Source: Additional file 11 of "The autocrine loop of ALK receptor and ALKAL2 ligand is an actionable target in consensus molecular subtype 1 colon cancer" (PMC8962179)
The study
The authors test what the receptor tyrosine kinase ALK does in human colorectal cancer cell lines of different molecular subtypes, using ALK inhibitors such as crizotinib in flat and three-dimensional culture.

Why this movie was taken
It is one of six time-lapse files (10 to 15) from a live spheroid assay. LoVo cells are seeded over 0.6% agar in 96-well plates, without attachment, and imaged in an IncuCyte S3. The series includes untreated wells and wells given crizotinib at seeding (50 to 1000 nM); which condition this file shows is not stated. Grey is bright-field. Green is a reporter added at seeding, either Cytotox Green (cytotoxicity) or Caspase-3/7 Green (apoptosis); which one is not stated. Single panel, 1.75 x 1.29 mm, scale bar 400 µm. The printed clock runs from 0 to 7 d 16 h, about 4 h per frame if evenly spaced (the text says every 6 h for 4 days).

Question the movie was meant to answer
How do the size, shape and arrangement of the cell clusters change over time, if at all, and does the green signal change, when and where?

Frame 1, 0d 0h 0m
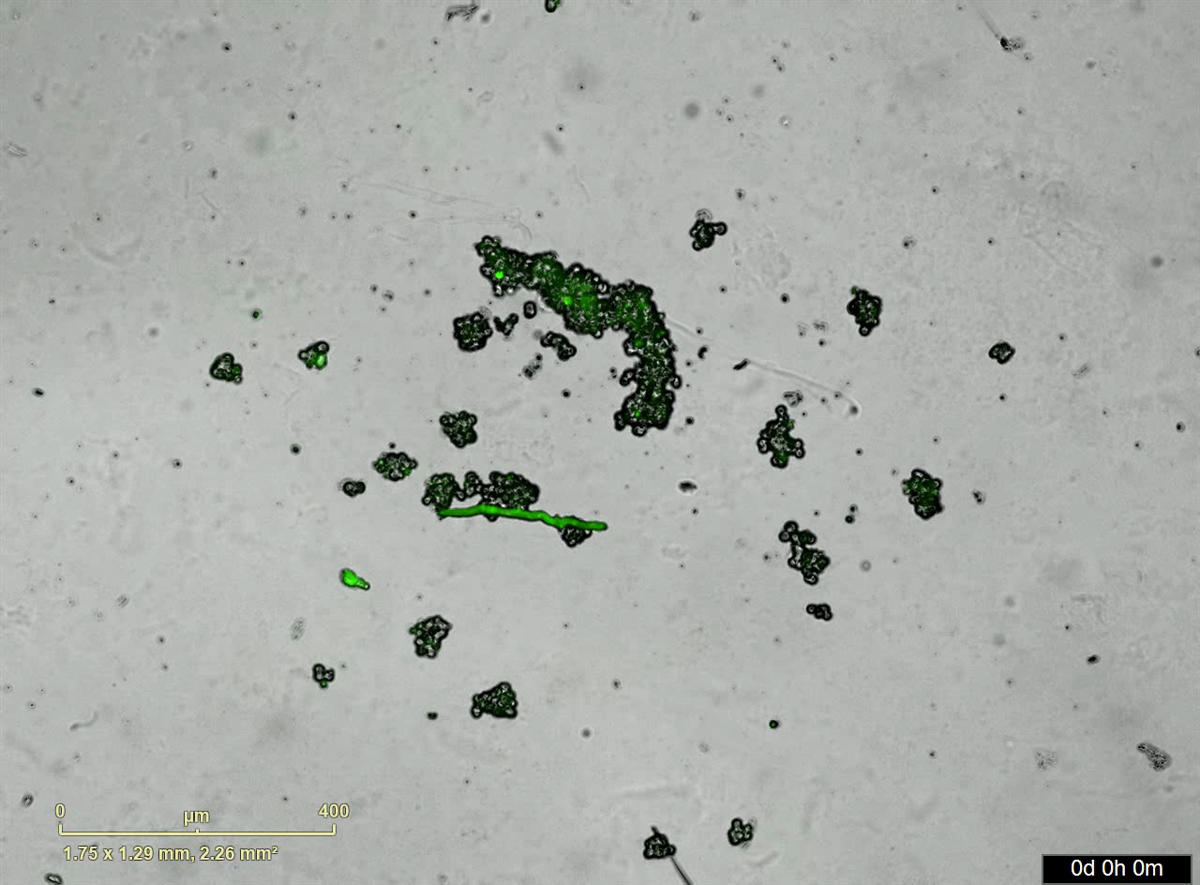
LoVo colorectal cancer cells sit here on agar that offers no adhesion, so they can hold only to one another. In such cultures, epithelial cells typically join through cadherins, tighten the contacts by actomyosin contraction and then proliferate as a spheroid; cells that fail to secure survival signals may die by anoikis. ALK, a receptor tyrosine kinase, can feed PI3K–AKT and MAPK survival and growth pathways. The assay asks whether blocking it with crizotinib, which also inhibits MET and ROS1, alters this process, though this well may be untreated.

At the start the cells are aggregated but not compacted. Individual round cells still bulge from every cluster edge, giving ragged outlines that suggest loose contacts without a shared, taut surface. One curved aggregate runs roughly 400 µm, amid scattered clusters mostly around 50 µm across; whether they formed by settling together or were seeded as clumps cannot be told.

The death reporter, marking either membrane rupture or caspase-3/7 activity, is strong in only a few spots within the large aggregate and in isolated small objects. Its faint haze in thicker clusters may be background. The smooth, intensely fluorescent strand touching one cluster is probably a fibre, so it should not count as cell death.

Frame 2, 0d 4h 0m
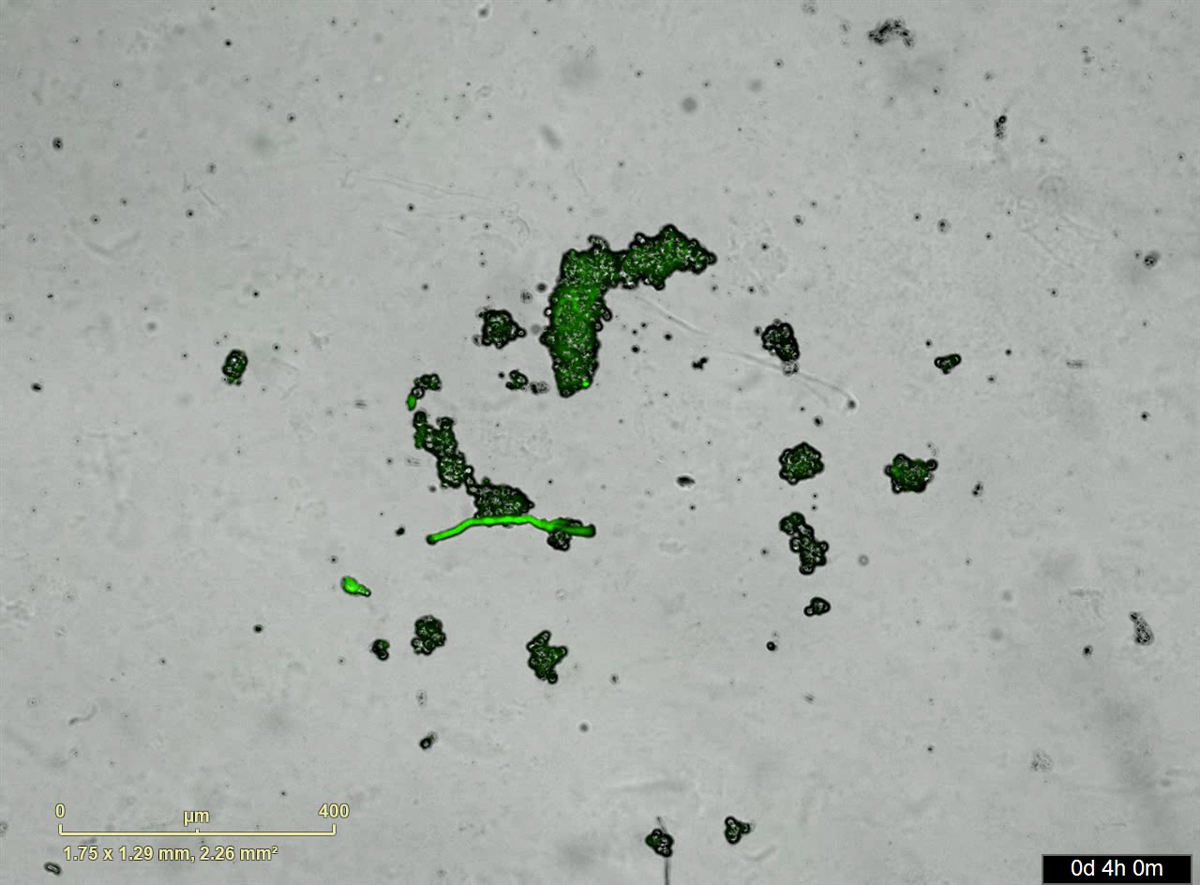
The LoVo cells are beginning to consolidate their contacts, while loose clusters are carried together over the non-adhesive agar. The large aggregate has reoriented and become shorter and thicker along much of its length. One arm now has a fuller, less indented edge, although single cells still bulge out. Cadherin adhesion and cortical tension would produce this, but tumbling could change the outline too. Four hours is too short for division to explain it.

Beside the fibre, separate clusters have apparently linked into a beaded chain joined by narrow bridges, and one cluster near the centre-right appears rounder. Drift in the medium probably brings them into contact, since whole clusters are displaced and cells here have little to crawl on. The fibre itself has bent, as a flexible passive object would.

The death reporter does not sweep through the field, and the large aggregate has fewer bright spots. An even haze rises across that aggregate, however: its summed signal is about 1.5 times the starting value while its footprint shrinks by about 15%. Stacking cells alone would leave the sum unchanged, so new cell death or reporter still loading into the cells is more likely than thickness.

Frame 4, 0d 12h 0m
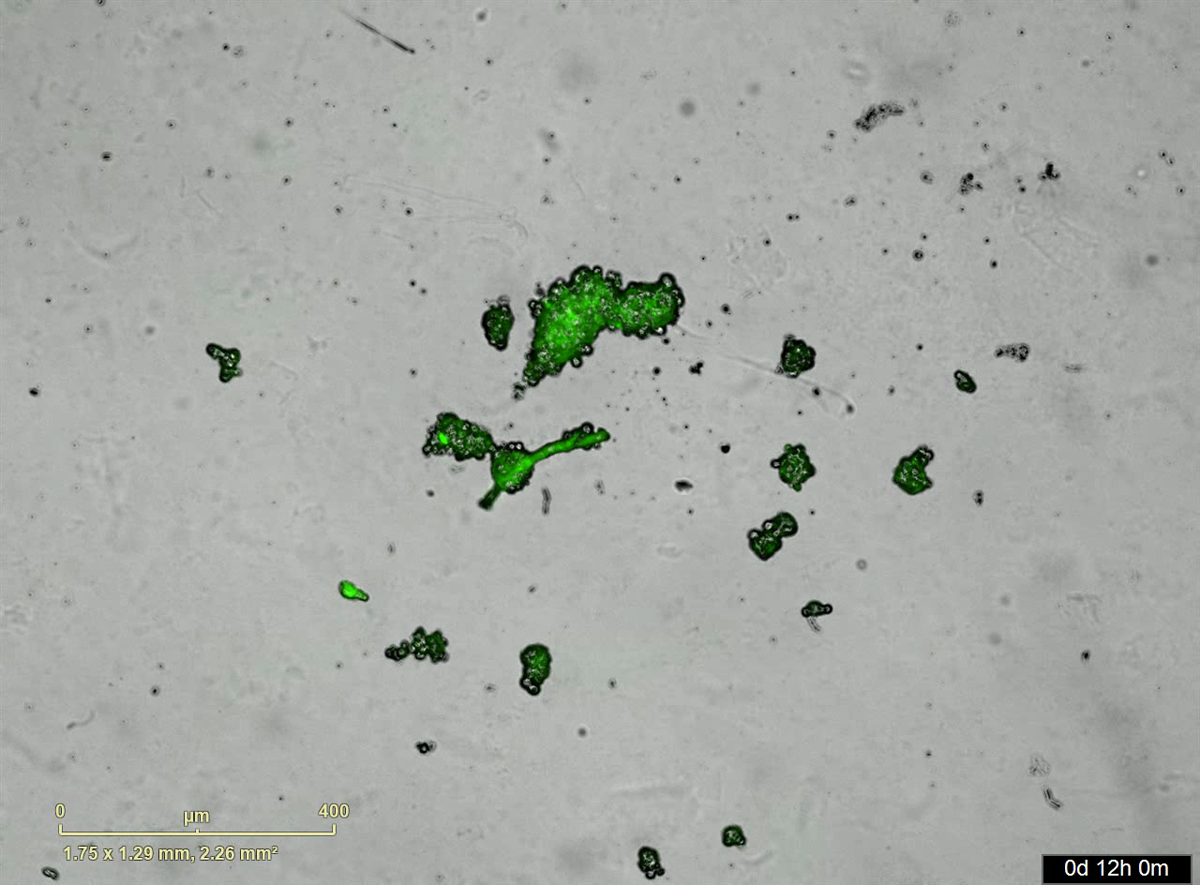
The LoVo clusters are now pulling themselves together: linked clusters shorten into fewer, thicker masses, as expected when cadherin contacts spread and cortical actomyosin pulls on them. The large aggregate's two arms draw in and its bend fills, leaving a broad wedge joined to a rounder lobe, and a small neighbouring cluster has apparently joined its lower tip. The beaded chain first takes up its loose end piece, then condenses into two lobes. One lobe gathers around the fibre, which has swung round, probably dragged by the attached cells. This steady shortening suggests cell-generated tension, beyond the drift I stressed earlier. Below the chain, two small clusters have also joined.

Compaction is incomplete, since single round cells still stud most edges.

The death reporter rises progressively inside the large aggregate, most in its thickest part. Thickness can explain where it looks brightest but hardly the rise, because the signal summed over the aggregate has grown about 1.6-fold in eight hours while its footprint shrank slightly. More labelled, probably dying, cells or continued reporter loading would do this. The small clusters brighten only a little and remain dim, so there is no general wave of death.

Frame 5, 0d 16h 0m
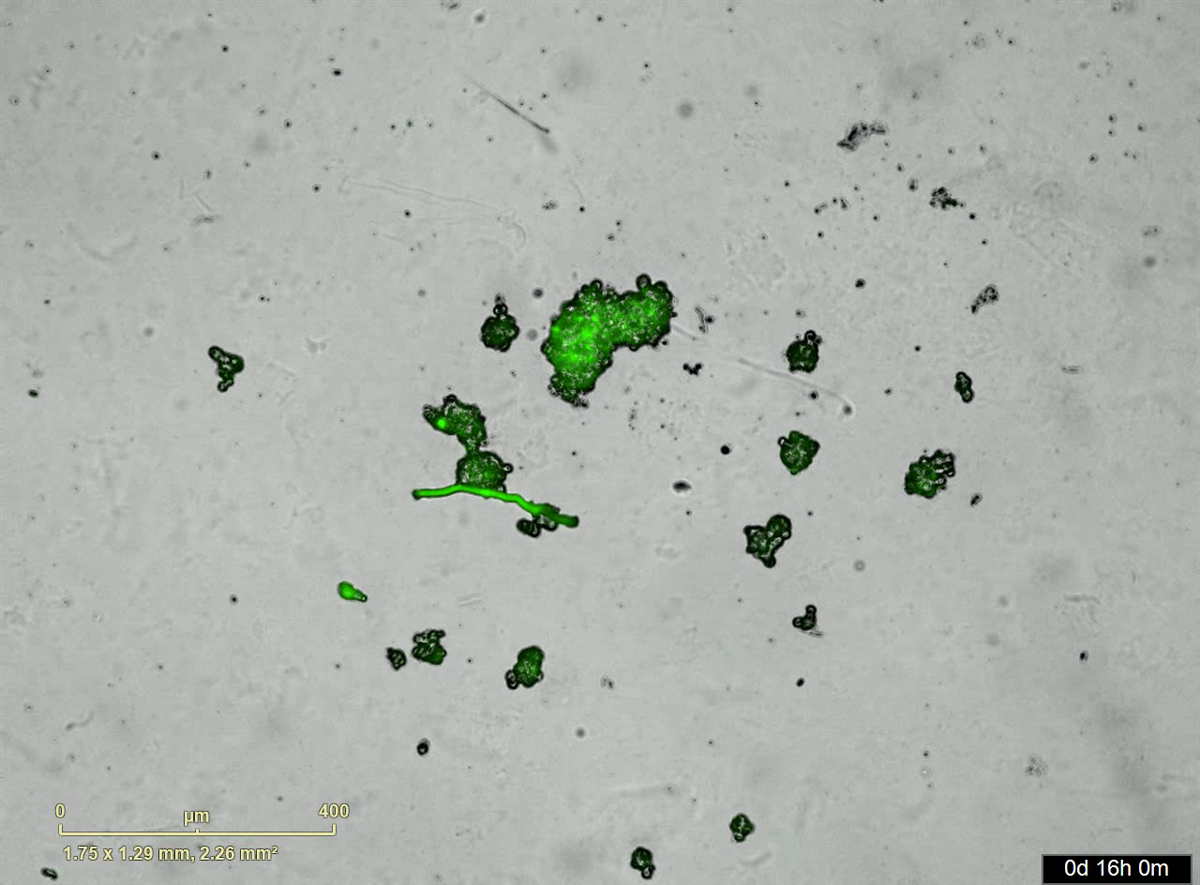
The LoVo cells keep drawing the large aggregate together. Its tapered lower tip has been taken into a blunter, fuller lobe, as spreading cell–cell contacts and cortical tension would do, though a tilt of the mass could contribute. A notch still separates the two lobes and round cells still stud the rim, so fusion is slow and incomplete. Beside the fibre, two masses remain joined by a narrow neck and have pivoted around it, so here contact has not yet become merging.

Adhesion is also reversible or weak in places: the small chain of cells at the lower left has come apart, its end piece now lying separate.

The fibre now runs along the edge of its lobe, so the cells were probably overlapping it rather than gathered around it as I suggested. With the fibre out of the way, that lobe is dim. The death reporter stays brightest in the large aggregate's thicker lobe, with no clear spread to the small clusters.

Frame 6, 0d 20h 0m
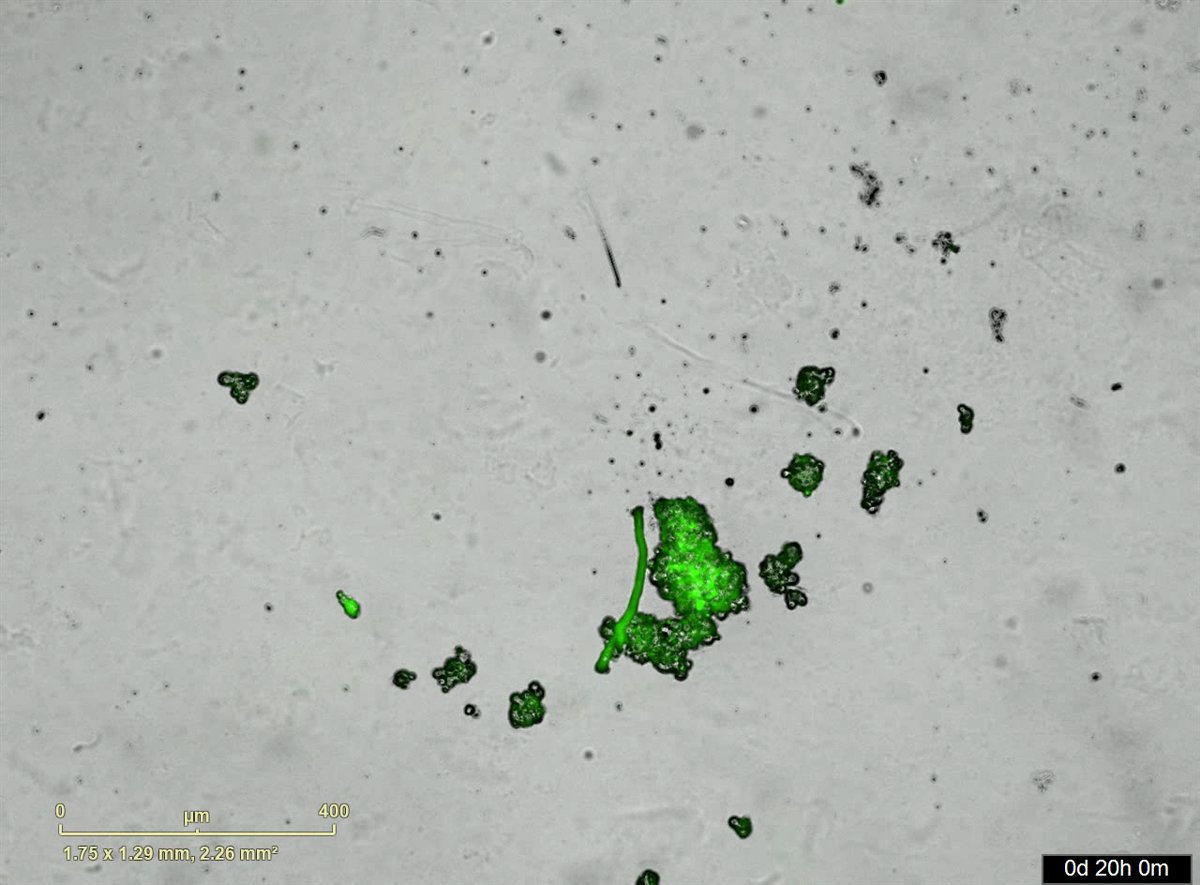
The LoVo cells now gain volume mainly by collision. The large aggregate and the fibre-bound clusters have come into contact, forming one mass, dimmer on the fibre side. The aggregate travelled roughly 350 µm in four hours, too fast for crawling on agar, and many clusters shifted the same way, so flow or a sloping surface probably carried them. The small cluster once beside the aggregate is no longer separate and was probably swept in. To the right, a small group of cells has also joined a neighbouring cluster.

Contact is not yet fusion: a deep cleft and a marked difference in reporter signal separate the partners. Within the fibre-side mass, though, the narrow neck is no longer evident, suggesting that those clusters have merged, unless they merely overlap in this orientation.

The death reporter stays strongest in the aggregate's thick part, even after it turned, so the signal belongs to that region. Thickness could still explain it, and the small clusters remain mostly dim.

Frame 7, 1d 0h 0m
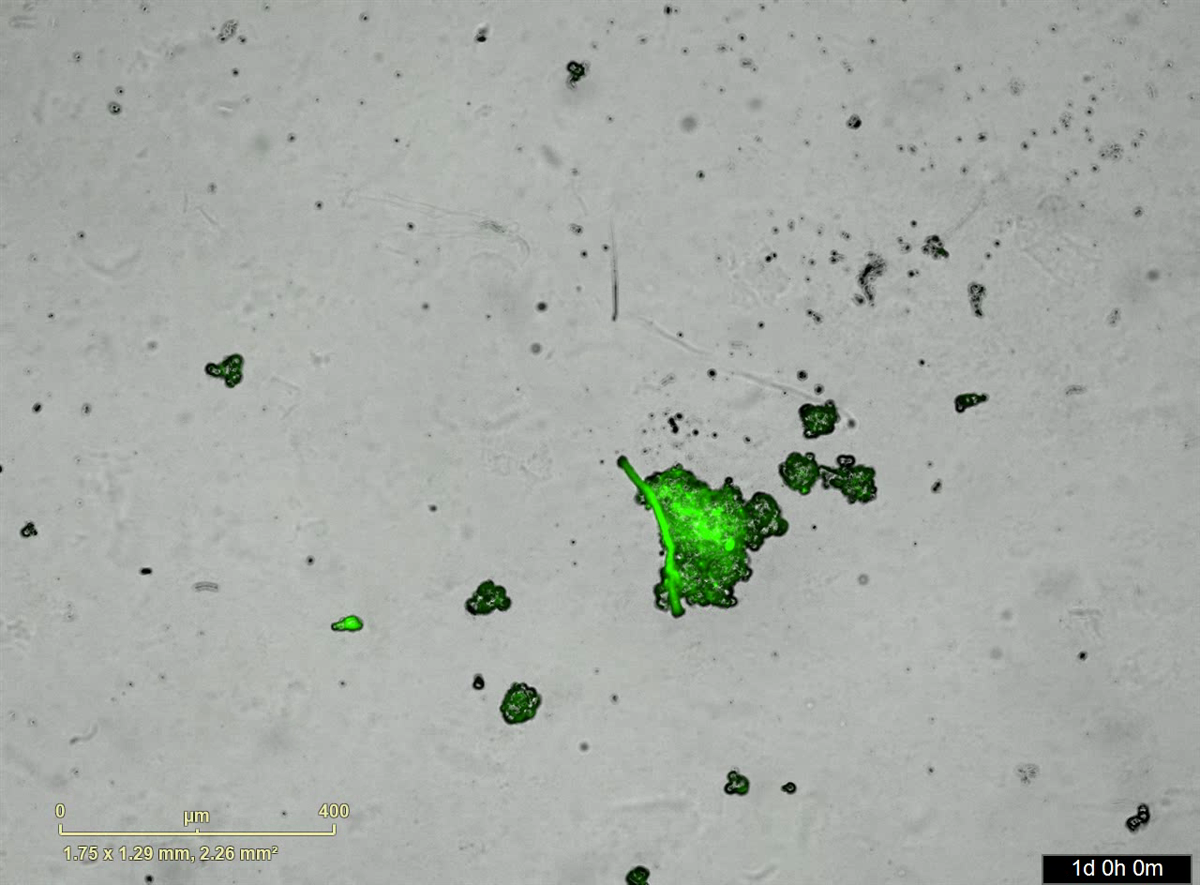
The LoVo cells are turning yesterday's collision into a joined mass. The deep cleft between the large aggregate and its fibre-side partner has closed, and the pair is now one shorter, broader body, about 210 µm long instead of 260 µm. Spreading cadherin contacts and actomyosin tension could zip up such a cleft, but the aggregate may also have hinged onto its partner, since its far end now lies against the fibre. The join is therefore faster than the slow fusion seen within the aggregate at 16 h, though single cells still stud the rim.

Recruitment continues: the small cluster to the right has docked as a distinct lobe, and two clusters further right are linked by a thin bridge. One lower-left cluster has rounded, apparently taking in its protruding cells.

The death reporter remains brightest in the original aggregate, including one intense spot near its lower right edge. The fibre-side tissue and new lobe stay dimmer, so contact has not spread the signal.

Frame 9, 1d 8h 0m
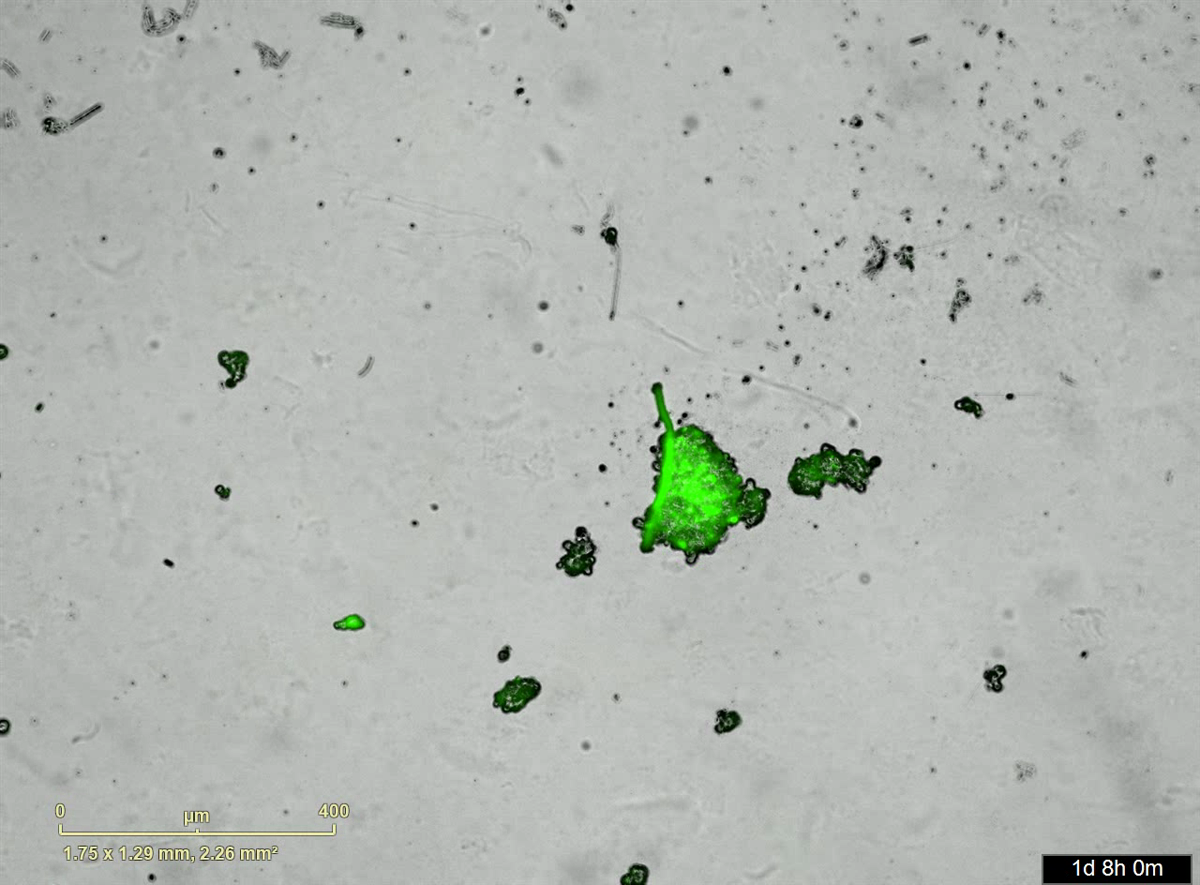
The LoVo cells are repeating, in a second group, the contact-then-shortening sequence. Three clusters to the right of the large aggregate first meet as a beaded chain, then condense within about four hours into a thicker body roughly 135 µm long, its necks largely filled. Spreading cadherin contacts under cortical tension would do this, though tilting may add to the shortening. Not every cluster tightens: the one left of the aggregate now has more single cells standing out from it.

The large aggregate has turned with its fibre and become slightly narrower without clear growth. Its docked lobe remains distinct, so it is not yet absorbed.

The death reporter now looks brighter across most of the merged body, including formerly dimmer parts. Packing is the main cause: the footprint shrinks by about 10%, while the signal summed over the body rises by less than 10%, so little new labelling needs to have appeared. A modest increase in dying cells could still be hidden where the brightest parts are near the display limit. The lobe and the new three-cluster mass stay dim, so the response remains local.

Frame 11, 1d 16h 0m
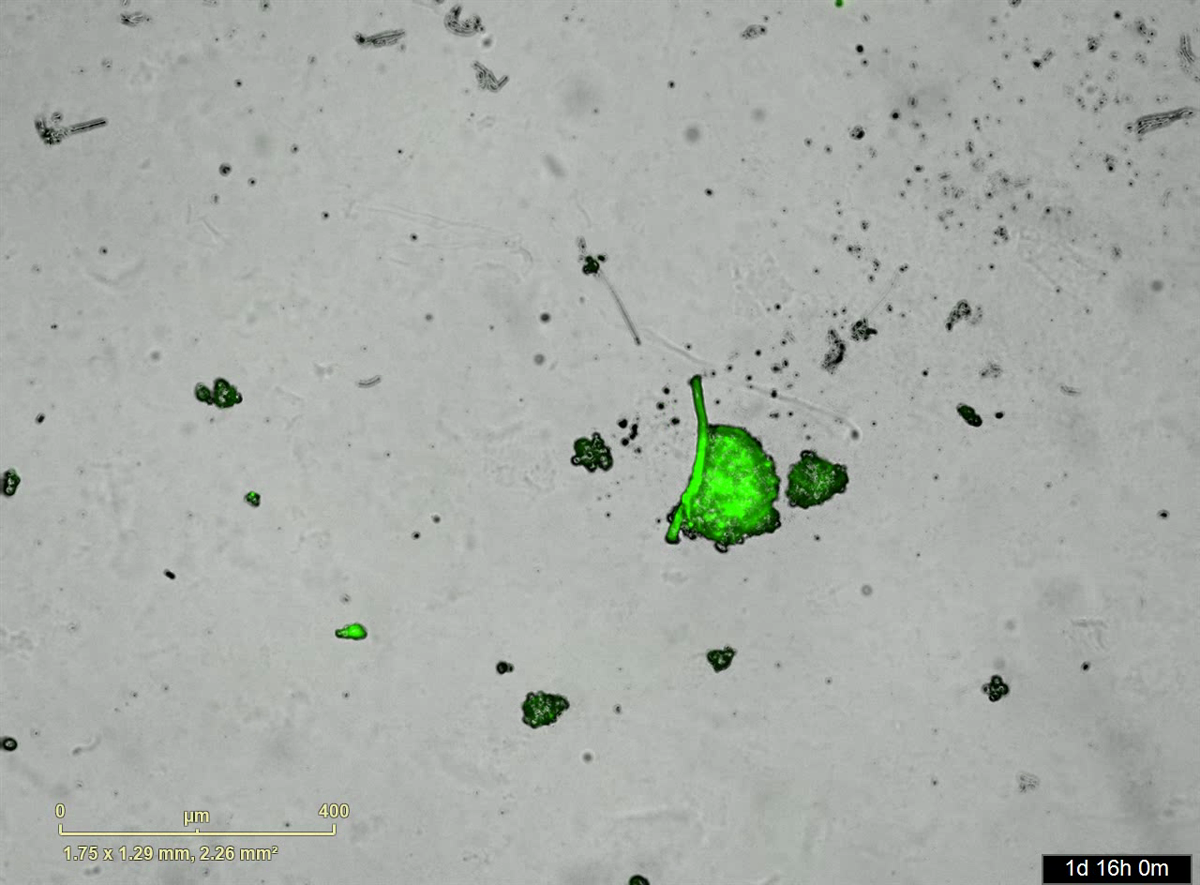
The LoVo cells complete two mergers. The lobe docked on the large aggregate is still distinct at 1d 12h, then is drawn into its flank by 1d 16h, leaving only a low, dimmer corner. The combined body becomes shorter and slightly broader, with a smoother outer rim. Spreading cadherin contacts and actomyosin tension could produce this, though rotation may hide part of the lobe. The neighbouring three-cluster mass shortens steadily from about 135 to 90 µm with little widening, so its cells probably pack more tightly and stack upward. Shrinking outlines here reflect compaction and do not themselves show cell loss.

Smaller clusters remain knobbly, and the upper-left one looks more lobed, so tightening is uneven.

The death reporter stays strong in the large body. The three-cluster mass remains dim despite compacting, so stacking alone looks a weaker explanation for the large body's brightness; more dying or dead cells there are plausible. A tiny cell group far to its left brightens, but death remains patchy.

